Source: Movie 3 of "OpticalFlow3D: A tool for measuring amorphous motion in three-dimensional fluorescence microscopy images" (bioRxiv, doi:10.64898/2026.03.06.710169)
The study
The authors present software that calculates optical flow, a motion vector at every pixel or voxel based on intensity changes in space and time, and try it on fluorescence movies from single cells to whole embryos.

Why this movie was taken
It is the two-channel example, applying the same analysis to two differently shaped structures in one cell. A living human U-2OS cell, with no drug treatment described, expresses mStayGold-RLC (myosin II) and mApple-LifeAct (actin). Left: Airyscan confocal images in grey; right: the matching computed flow fields. Top row: myosin II; bottom row: actin. On the right, hue gives flow direction in the image plane (theta); the colour key is not in the movie, and the meaning of the darker shades is not stated. Pixels with low-confidence flow are masked out. Stacks of 3 slices, 0.3 µm apart, were taken every 30 s; the clock (MM:SS) runs from 01:30 to 13:30. Playback is 6 frames per second. Scale bar 5 µm.

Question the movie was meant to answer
In which directions do myosin II and actin move across the cell over time, and how do the two compare?

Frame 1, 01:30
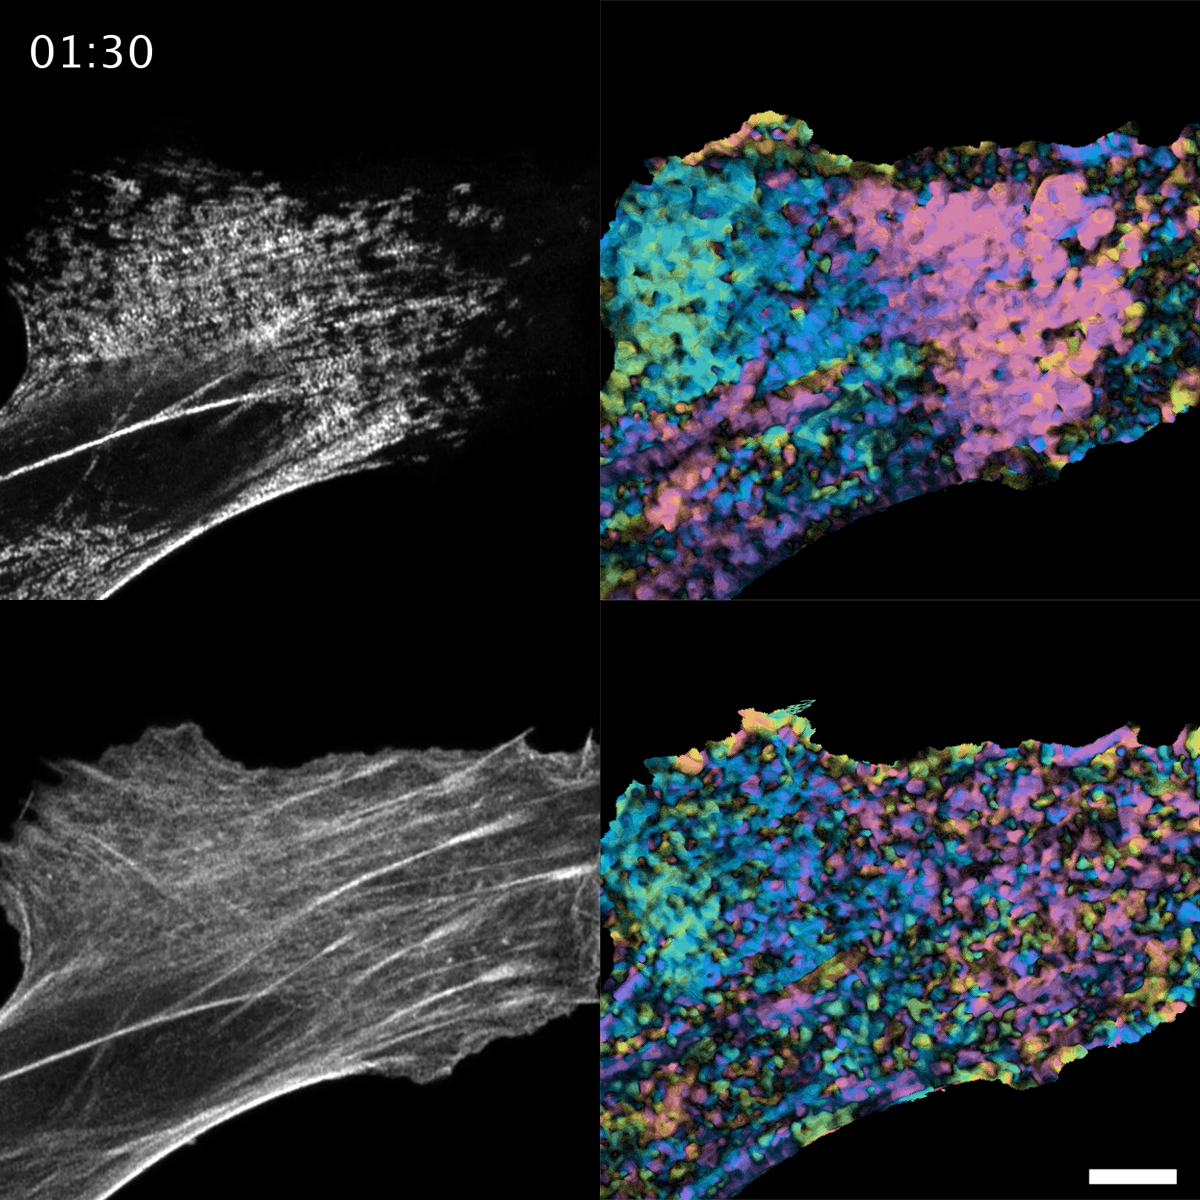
This U-2OS cell spreads and pulls using actin filaments and the myosin II motors that slide them. In other spreading cells, actin assembles at the edge and flows inward, while myosin II forms bipolar filaments behind the edge, contracts the network and helps gather it into stress fibers anchored at adhesions. RLC marks the motor and LifeAct the filaments, so the movie tests whether the two travel together.

The cell is already polarized and under tension. Myosin II sits as dense short puncta and stripes, as expected of filament stacks, across the broad lamella, but it is nearly absent from the outermost several micrometres on the right, where actin continues to the ruffled margin. That fits newer actin that has not yet recruited motors. Both proteins line the concave lower edge and one straight bundle crossing a dim zone, probably over or under the nucleus.

Myosin II already moves in large coherent domains: the left and right parts of the lamella flow in different directions, with intermediate directions between them. Actin shows a similar left-right trend, but broken into small patches, perhaps because its dense, continuous mesh gives fewer trackable features or because filaments turn over. Without the direction key, inward convergence is only a guess; later frames can test it.

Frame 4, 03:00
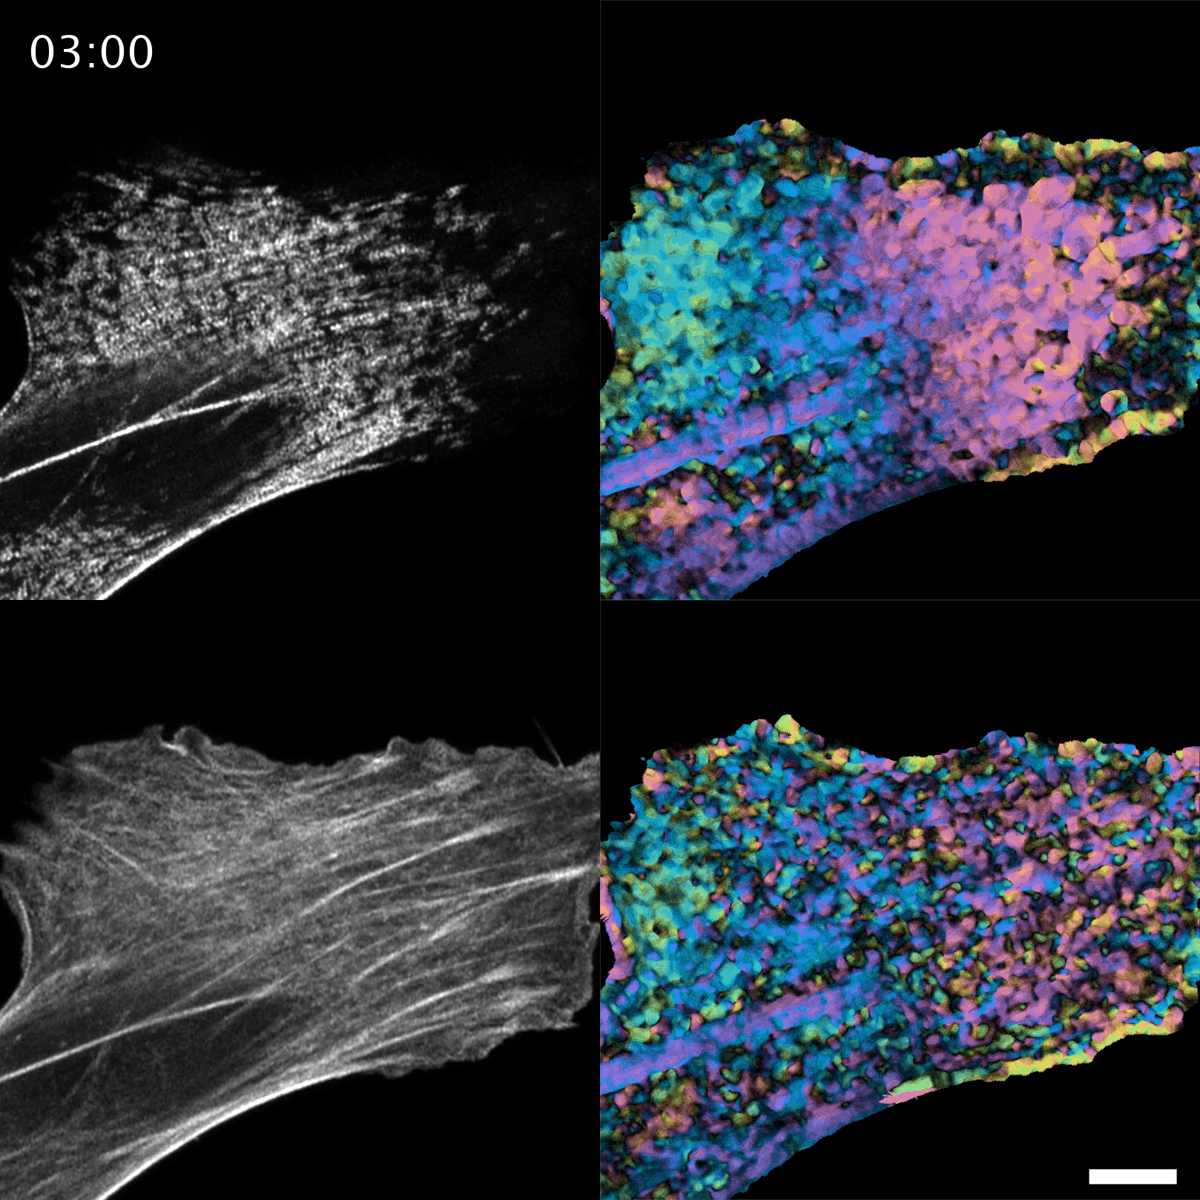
The cell's interior contractile flow stays steady while its margin remodels quickly. Over 90 s the two myosin II flow domains of the lamella hold their places and directions, so motor filaments probably keep feeding through a lasting tension pattern; opposing domains also argue against simple stage drift. Actin repeats this left-right split, still in fragments.

The clearest change is in the straight bundle crossing the dim zone. Its direction, patchy at first, becomes uniform along most of its length by 03:00, and actin and myosin II match there. The bundle has barely shifted, so it is probably moving slowly as one tensed cable with its motors attached. Its motion is best detected sideways, so sliding along its axis could be missed. This agreement favors poor tracking in the mesh, rather than true decoupling, as one reason for actin's patchiness.

At the upper margin, actin protrusions change shape and one folds into a bright ruffle, with flow directions switching within 30 s, consistent with rapid assembly and folding where myosin II is sparse.

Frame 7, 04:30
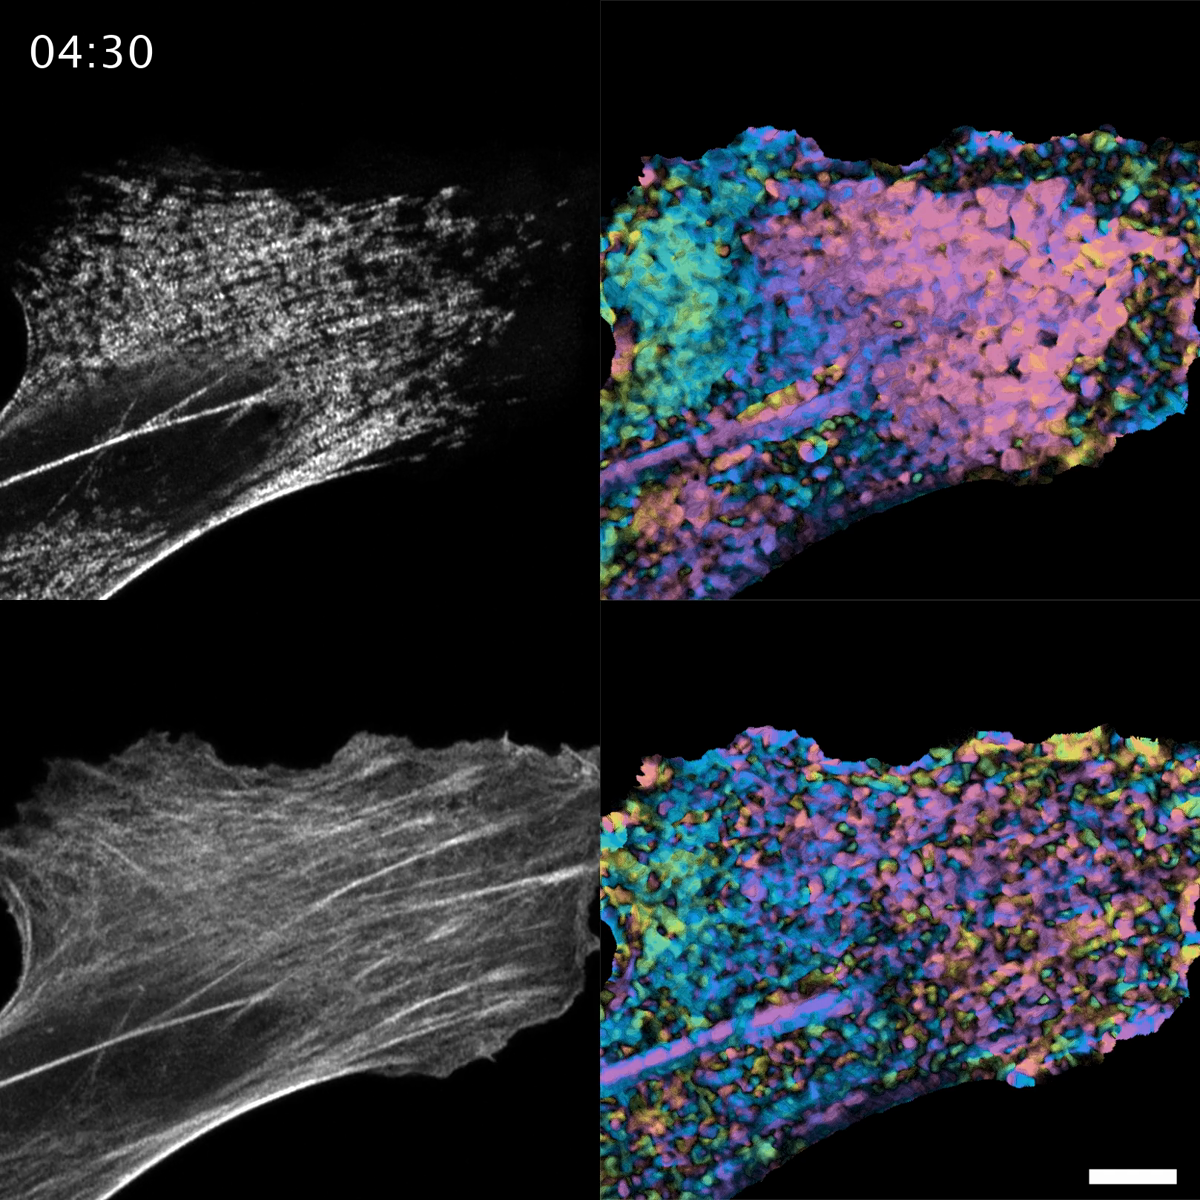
The contractile lamella draws its two ends toward the middle, so the convergence guessed earlier gains support. RLC stripes behind the ruffled margin move inward at about 0.3 µm/min, and those on the opposite side move toward them at about 0.15–0.2 µm/min. The cell's edges fit this reading: the lower right margin switches from retreating to extending, the upper right margin pushes out and the upper left protrusion shrinks back, each with a matching flow hue.

The right-hand domain also spreads: the line where the two flows meet moves about 3 µm toward the left domain from 03:00, in both channels. Perhaps motors there are engaging more of the network. Myosin II remains scarce at the margin, but a faint RLC punctum appears in the ruffled zone around 03:30 and travels about 1 µm inward by 04:30, perhaps a newly assembled filament stack.

The straight bundle shifts about 0.35 µm toward the concave edge, actin and myosin II together. A thinner strand branching from it shows a different flow direction, perhaps because the two are splaying apart.

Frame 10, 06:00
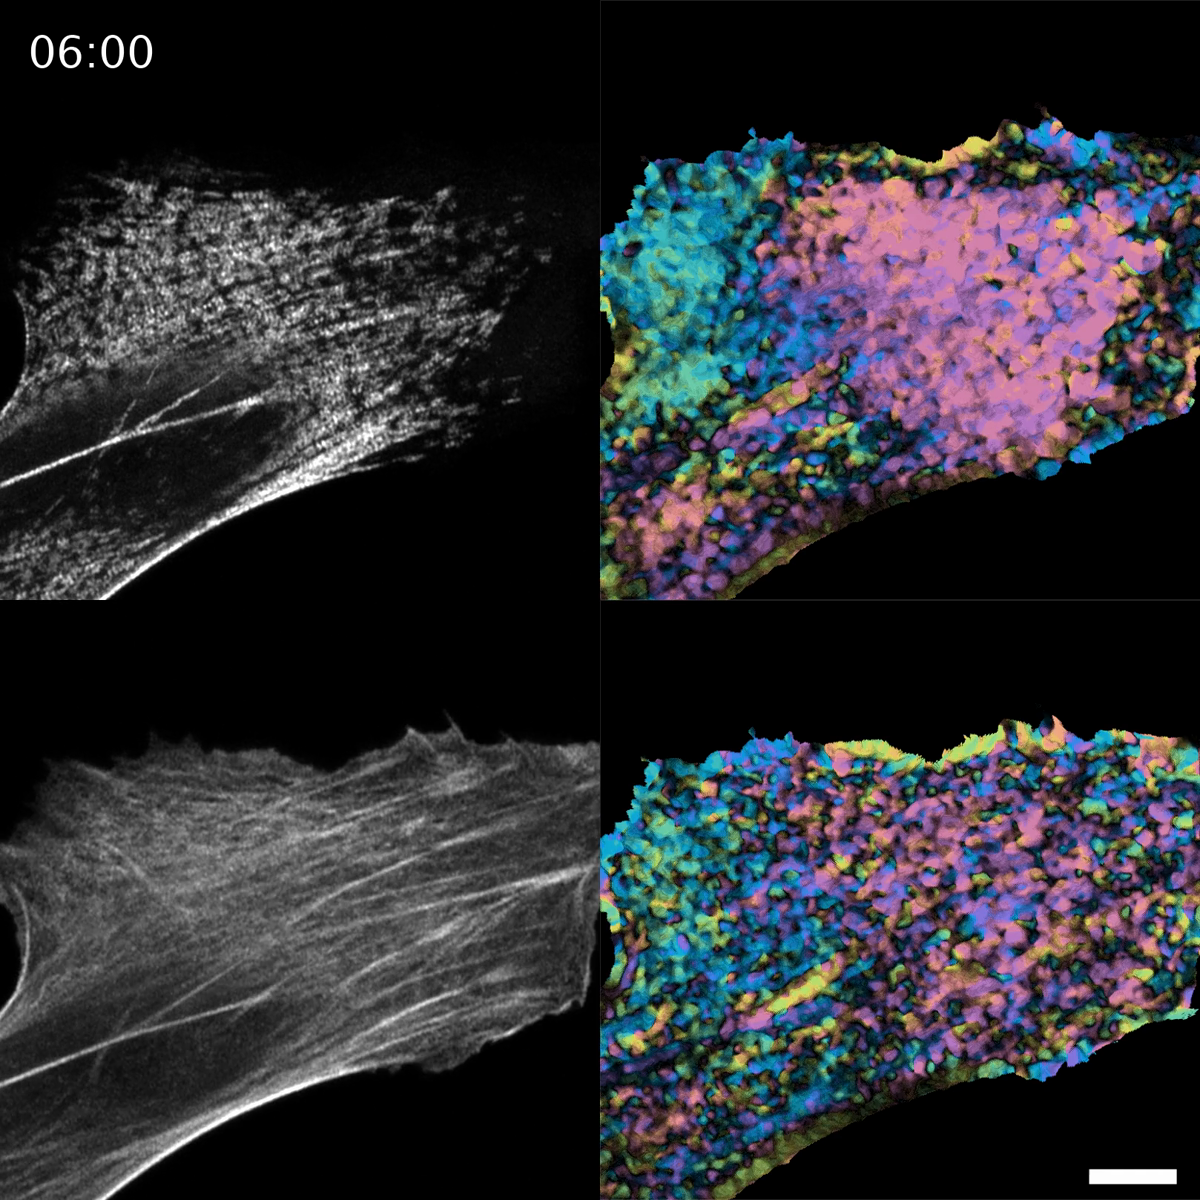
The cell keeps contracting its lamella steadily while its tensed cables change motion one at a time. The two myosin II domains still oppose each other, and the left one now carries a consistent direction up to the upper left margin. Motors are also being added from the ruffled zone: the RLC punctum seen there earlier moves another 1.2 µm inward over these 90 s and brightens, probably as its filament stack grows.

The straight bundle has probably stalled: its uniform flow breaks up by 05:30, more clearly in actin, with its position nearly unchanged. The thin branch moves away from it toward the extending upper margin, and where the two were still joined at 04:30 a gap of about 0.6 µm now separates them in both channels. They are therefore splaying apart at the fork.

The concave edge reverses its flow in both channels, probably as its tension balance changes, though it hardly moves. At the lower right margin, flow turns inward around 05:00–05:30, then outward again in places by 06:00, suggesting protrusion and retraction cycles of a minute or two, much faster than any change in the interior.

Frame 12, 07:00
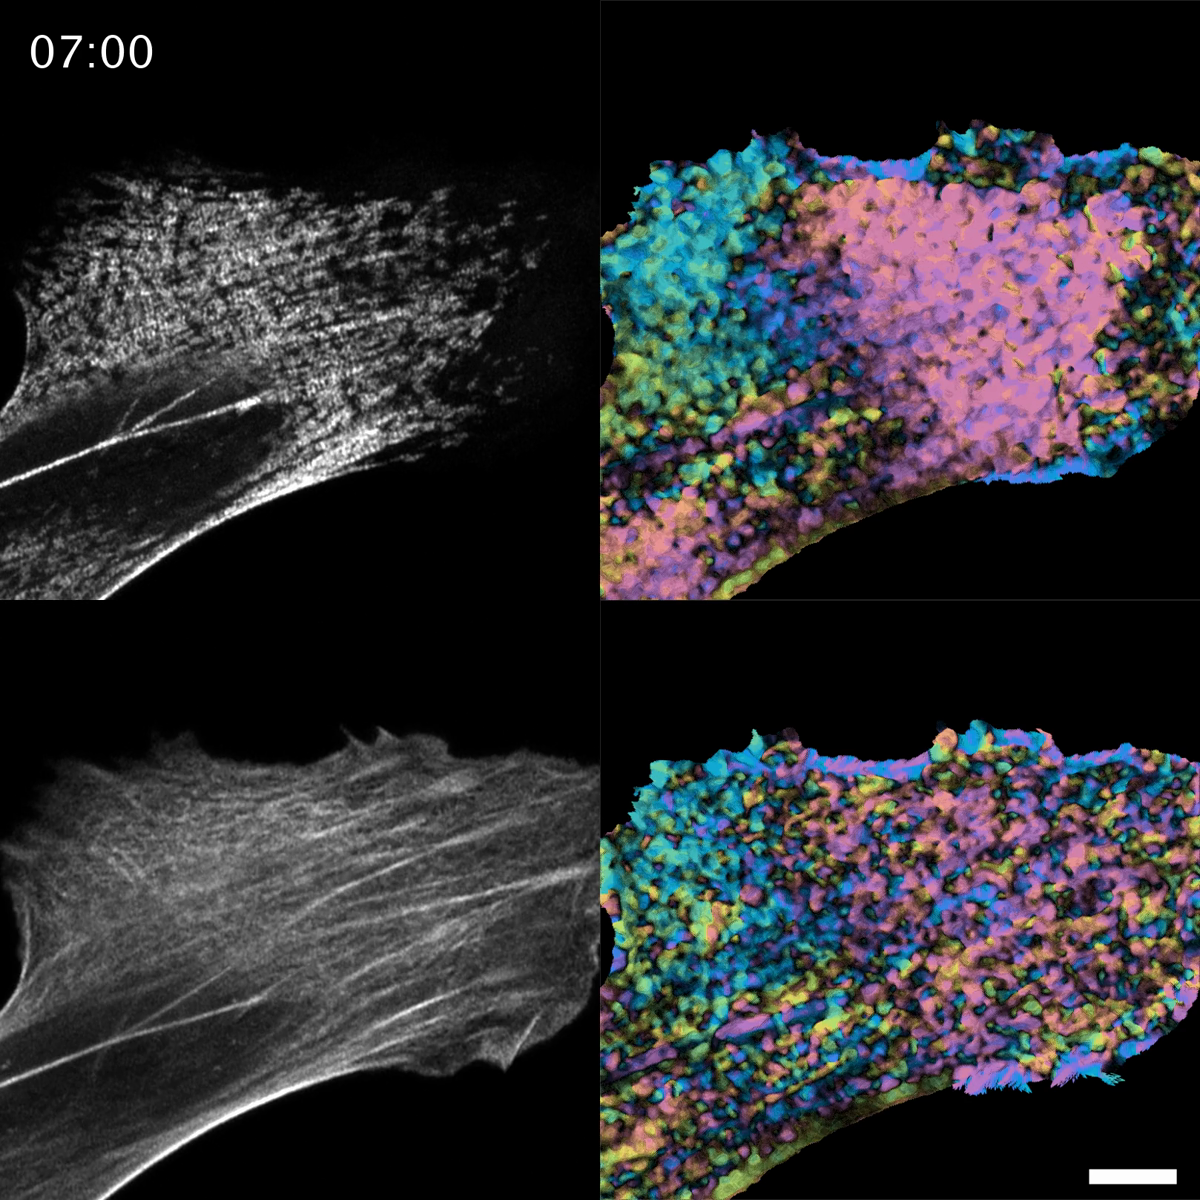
The cell is now extending one margin while withdrawing another, and both changes appear driven by actin with little myosin II. The lower right margin advances roughly 1–2 µm and raises a bright pointed fold, probably from rapid filament assembly; RLC stays almost absent there. This outward phase persists through the minute, so not every cycle is brief. Along the upper margin, one stretch retracts about as far while the neighbouring notch fills in, hinting at protrusion passing sideways along the edge.

Both edges now move in the same absolute direction and share similar flow hues, which strengthens the rough direction key. By that key, the two myosin II domains still converge, with intermediate flow between them angled toward the dim zone. Actin keeps this trend in fragments.

Part of the straight bundle regains flow toward the concave edge, more coherently in myosin II than in actin, although it hardly shifts. The thin branch has patchier flow by 07:00, yet the gap at the fork keeps widening, at roughly 0.1 µm/min in both channels, so splaying continues.

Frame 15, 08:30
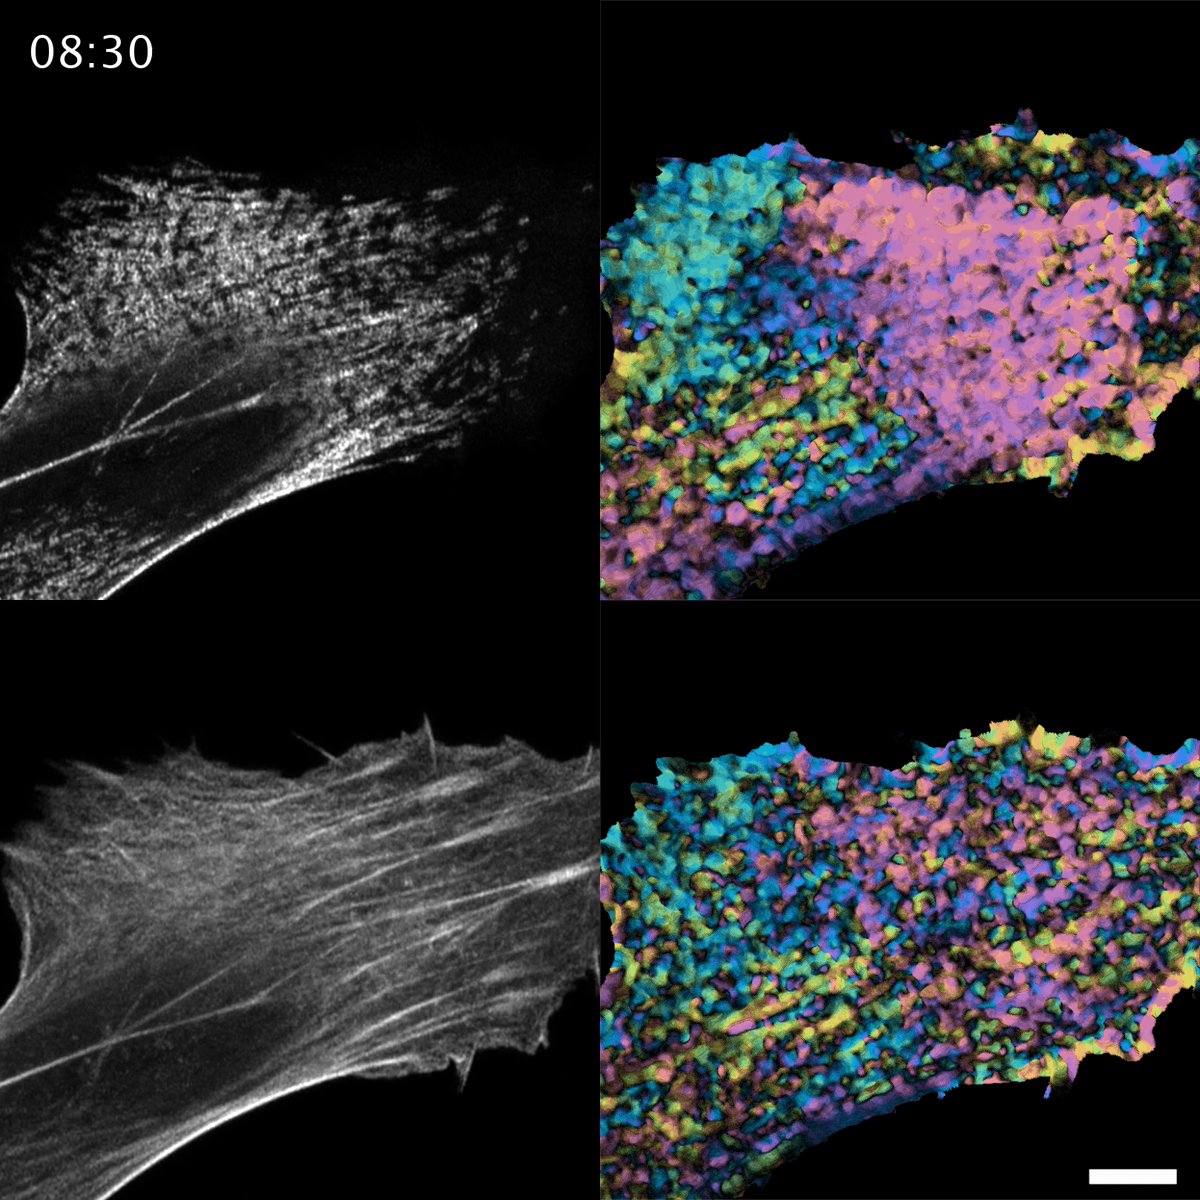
The cell swaps its active margins while the contractile lamella keeps converging. The outer part of the lower right margin, which was extending, retracts 1 µm or more from 07:30 onward and leaves pointed projections. The longest slides along the margin toward the concave edge at about 2 µm/min, so it is not held in place; lateral drift of such actin bundles is coupled to inward actin flow in other cells (PMC7296148). Part of the upper right margin advances and sprouts thin actin spikes. Both edges move the same absolute way, and their flow hues again match, supporting the rough key.

By that key, the concave edge reverses from slight inward to outward flow, starting beside the lamella and reaching most of the visible edge by 08:00 in myosin II, with patchier actin, so tension may be redistributing along the cable.

A few new RLC puncta appear far out in the actin-rich right margin, perhaps new motor filaments assembling ahead of the inward flow. The straight bundle keeps splitting from its thin branch, while a third, steeper strand crosses both. Beyond the fork the bundle has lost about half its RLC since 06:00, while the lamella's RLC is unchanged, so that limb is probably disassembling or leaving focus.

